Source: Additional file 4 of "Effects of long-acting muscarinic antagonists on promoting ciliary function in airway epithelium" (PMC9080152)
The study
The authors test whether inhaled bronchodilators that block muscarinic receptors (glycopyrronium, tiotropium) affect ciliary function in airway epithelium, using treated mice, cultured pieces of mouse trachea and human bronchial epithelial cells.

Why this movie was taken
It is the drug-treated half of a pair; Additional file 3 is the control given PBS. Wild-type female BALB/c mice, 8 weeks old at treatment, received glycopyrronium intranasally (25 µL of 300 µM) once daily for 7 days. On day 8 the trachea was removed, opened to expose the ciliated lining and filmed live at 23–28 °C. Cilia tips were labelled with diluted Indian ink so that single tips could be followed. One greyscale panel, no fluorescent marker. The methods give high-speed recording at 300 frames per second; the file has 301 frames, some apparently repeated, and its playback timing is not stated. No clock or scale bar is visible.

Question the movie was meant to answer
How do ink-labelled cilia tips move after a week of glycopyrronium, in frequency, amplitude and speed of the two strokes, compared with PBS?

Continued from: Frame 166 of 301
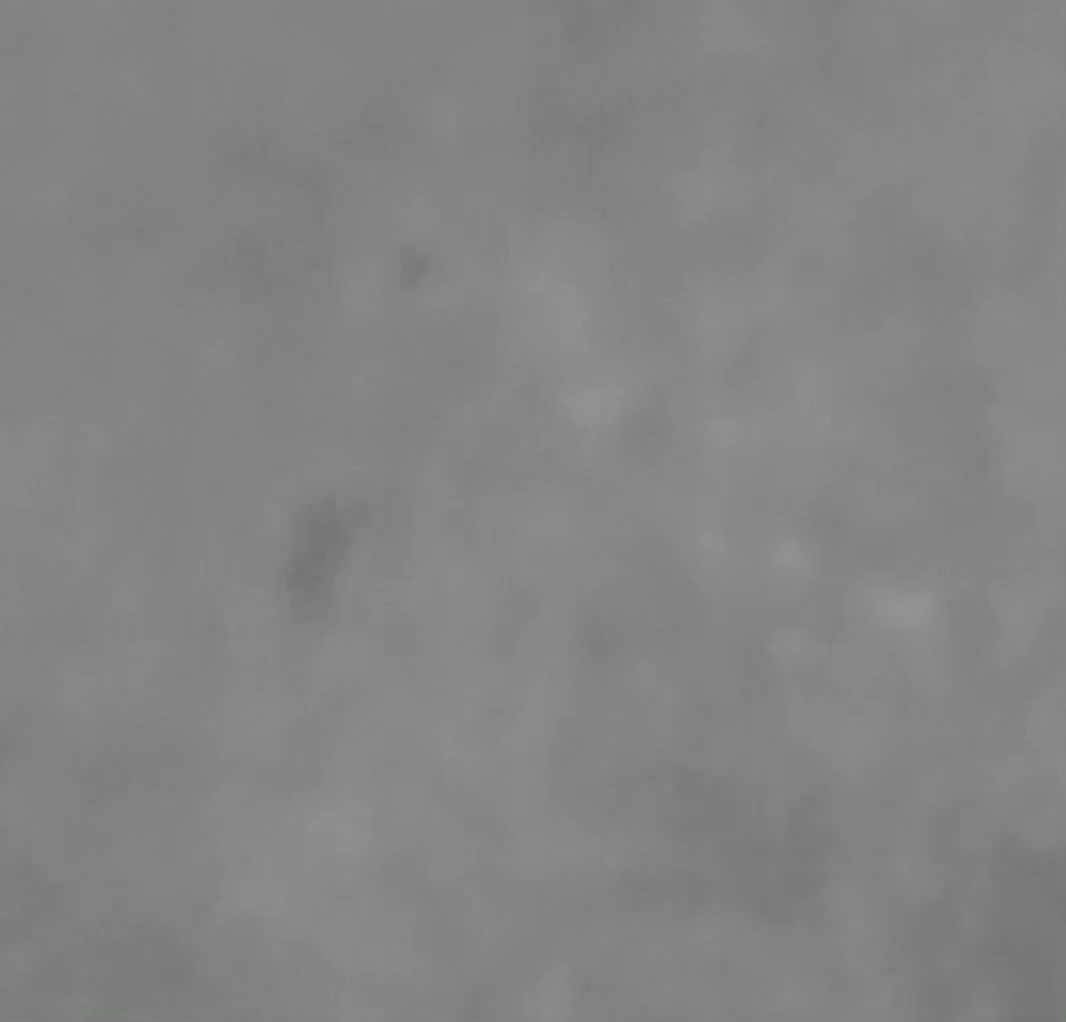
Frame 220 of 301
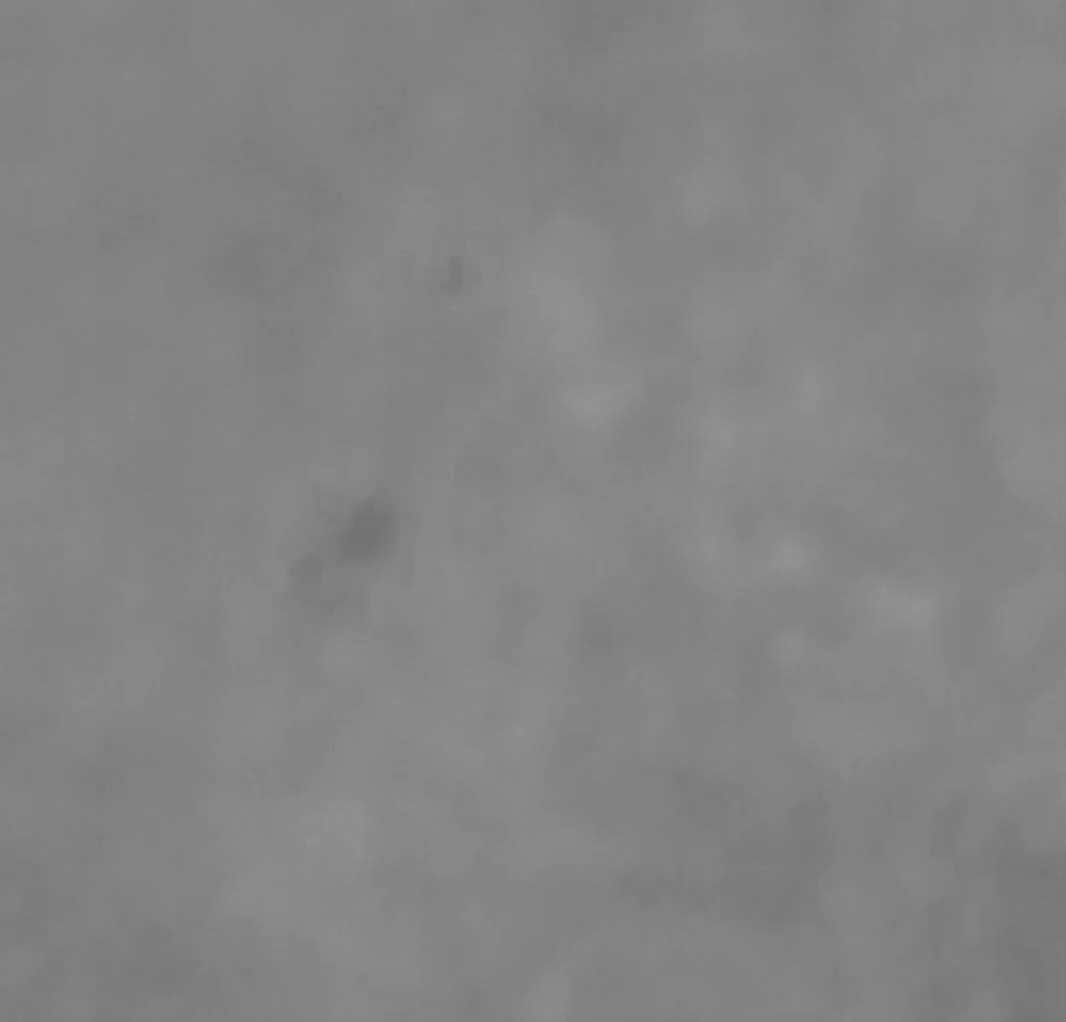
The multiciliated cells are still beating steadily about four cycles later, with no fatigue. The larger deposit even sweeps about 10% farther for two beats before settling back, and nearly retraces its position after 14 frames, so dynein switching still seems regularly timed.

The stroke asymmetry is weaker rather than clearer. The larger deposit goes forward in about four frames, dwells for four to five, and returns in about five at roughly 70 to 90% of its forward peak speed, usually on a slightly displaced track. The effective direction is still forward, but by a smaller margin. Its ink also separates into a darker core and a trailing tail part-way through this interval. The compact spot and background do not change likewise, so ink moving among tips or in mucus is more likely than a field-wide focus shift.

The compact spot now makes most of its forward move in two or three frames and returns more gradually, unlike the slow advance I described before. Both deposits sweep the same way, the compact spot two or three frames later, as expected if basal bodies share a planar polarity.

The small speck advances during the dwell, then falls back alongside the larger deposit. It turns back about three to four frames late, roughly a quarter-cycle, so its lag is steady and not opposed beating.

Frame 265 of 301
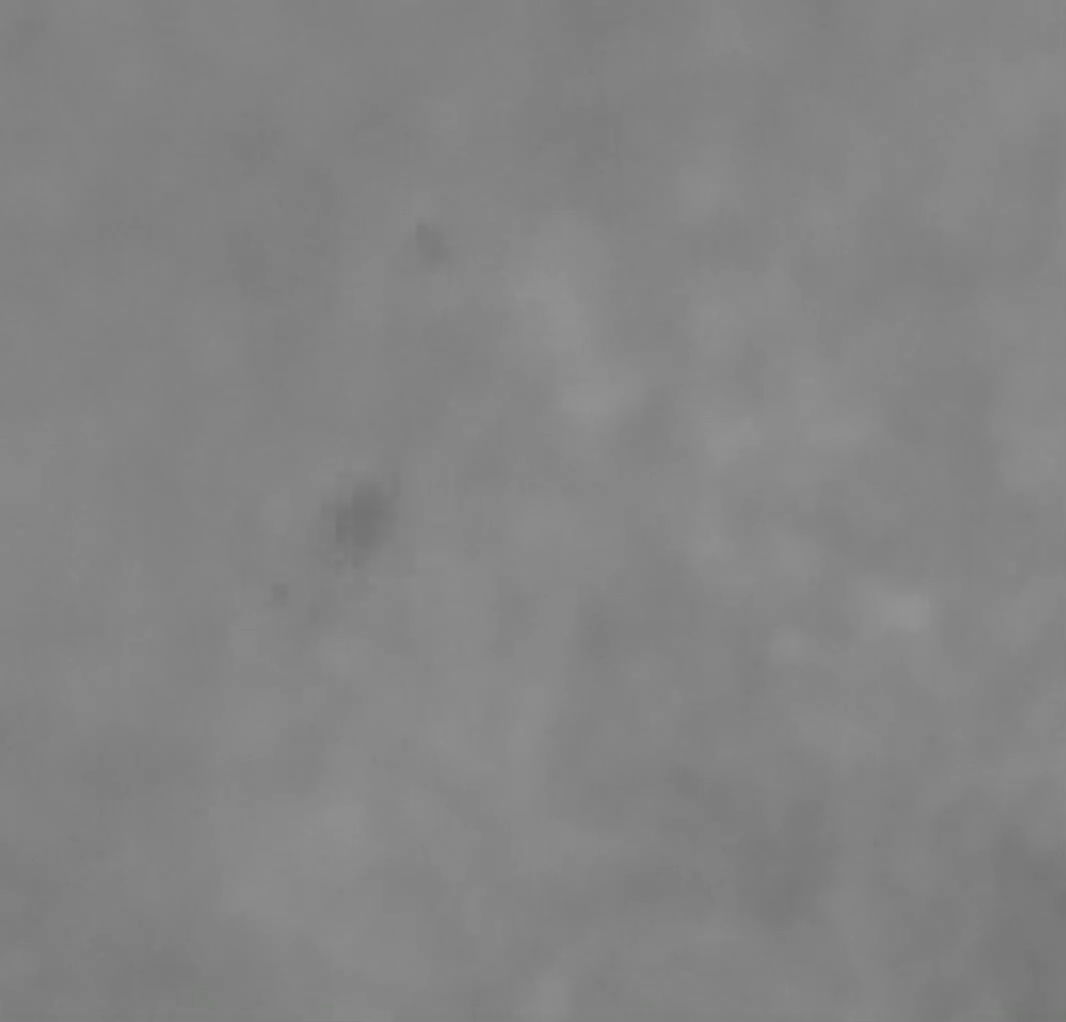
The cilia under the larger deposit still beat at full reach, so dynein switching and ATP supply remain steady. The deposit moves fastest just after leaving its rear limit, dwells for about four frames, then returns at roughly 70 to 85% of its forward peak speed. The forward peak itself is about 15 to 20% lower than in the early cycles while the return is unchanged, so the gap between the strokes has narrowed from the forward side; spreading of the ink could contribute. After 14 frames it is slightly farther along, so the period is a little under 14, about 22 beats per second.

The small speck falls back with the larger deposit and is still moving toward its rear limit as the larger one sets off again, consistent with a neighbouring cilium that shares the rhythm but lags.

The compact spot loses its loop in the latest beat: it jogs slightly, then creeps by less than its own width without a clear return. Its ink may have slipped from the tip or caught in mucus, or that cilium's stroke may have shortened. Full reach therefore now holds only for the larger deposit, and one spot cannot implicate glycopyrronium.

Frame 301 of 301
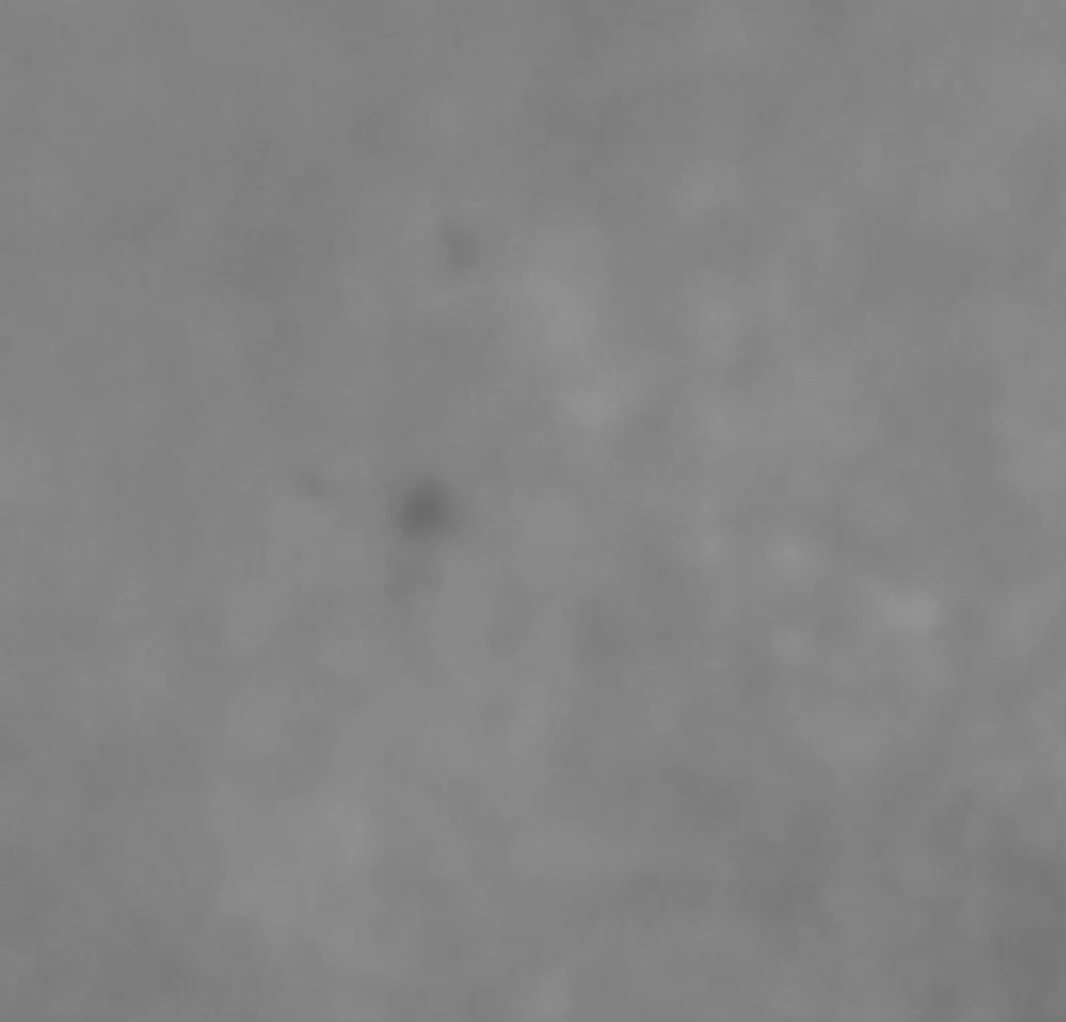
The ciliated cells end the recording still beating at full reach. The larger deposit returns almost exactly to its place after 14 frames, and over the whole recording its cycles average about 13.8. That is about 22 beats per second at 300 frames per second, with cycle lengths varying by only a fraction of a frame.

The compact spot traces a closed loop again, about two-fifths to half as long as the larger deposit's path. My previous suggestion that its ink had slipped or stuck, or that its stroke had lastingly shortened, is therefore not supported. In the last beat both deposits leave their rear limit together and surge forward. The larger one then dwells for about four frames and starts back first, while the spot holds a frame or two longer; its return in the latest complete cycles peaks at roughly 75 to 85% of its forward speed. This supports a forward effective stroke with shared polarity, the lag lying mainly in recovery. The small speck still advances late, during the dwell.

Dynein-driven beating clearly persists after a week of muscarinic block; whether its rate, reach or stroke speeds changed needs the PBS movie.

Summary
Multiciliated cells of the mouse trachea move mucus by repeated bending of their cilia: axonemal dyneins slide the microtubule doublets, and alternating dynein activity produces a fast effective and a slower recovery stroke. In this drug-treated trachea the ink-marked cilia beat without arrest from frame 1 to 301, about 1 s at 300 frames per second. The larger deposit makes 22 successive passes, 13.8 frames apart with little variation. Typically, it moves forward in three to four frames, dwells for four to five, and returns in five to six on a slightly displaced track at lower peak speed. The compact spot shares the rhythm over a shorter and much more variable path; its brief lapse near frame 265 had gone by frame 301. The small speck lags by about a quarter-cycle. The sustained rhythm implies adequate ATP and intact dynein switching, though neither was measured.

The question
This movie answers in part. After a week of glycopyrronium, the marked cilia beat at about 22 per second. The ink moves through the apparently repeated frames, so only different playback timing would change this. The larger deposit sweeps roughly two to two and a half of its own widths, and the compact spot from a fifth to four-fifths as far; without a scale bar, neither gives micrometres. Return peak speed is about 72% of forward peak speed, from about two-thirds early to about three-quarters late, as the forward peak falls by 15 to 20%. Frames 1, 69, 220 and 301 show the positions; the kymograph shows the rhythm.

In the PBS companion movie, one ink deposit beats every 21.3 frames, about 14 per second, with longer dwell and recovery (about eight frames each) and a return at about 55% of forward peak speed. The same ink method gave a control median of 14.9 Hz (range 10.6 to 18.8) in mouse trachea (PMC7590254), so the PBS rate looks ordinary and the treated one fast. Beads over the treated trachea also drift about twice as far per frame as over the PBS one, at the same scale bar. These comparisons point toward a faster beat after glycopyrronium, but single example movies cannot separate drug from mouse, cell or temperature, and reach and absolute speed cannot be compared without scale.

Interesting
1. Neighbouring cilia seem to share a rhythm but not a phase: the compact spot lags by about nought to three frames, varying over time, and the small speck turns back three to four frames late. This could reflect fluid coupling and a metachronal wave. I am moderately confident of the lags, less of the wave. Phase maps from many labelled tips, with medium viscosity varied, would test it.

2. The forward and return tracks usually differ slightly. Isolated mouse tracheal cilia carry the tip higher in the effective than in the recovery stroke (PMC6197291), so the displacement, and the ink's darkening at the forward end, may be a projection of that height difference as well as a sideways swing. I am fairly confident of separate paths, less of their three-dimensional form. Side-view or multi-plane high-speed imaging would show it.

3. From about frame 183 the larger deposit develops a darker core and trailing tail, while the rhythm persists. Compact-spot contrast and background sharpness stay constant, so field-wide focus drift is unlikely; ink redistributing among tips or in mucus is more likely than a changed waveform. My confidence is moderate. Smaller beads on single tips would separate these.

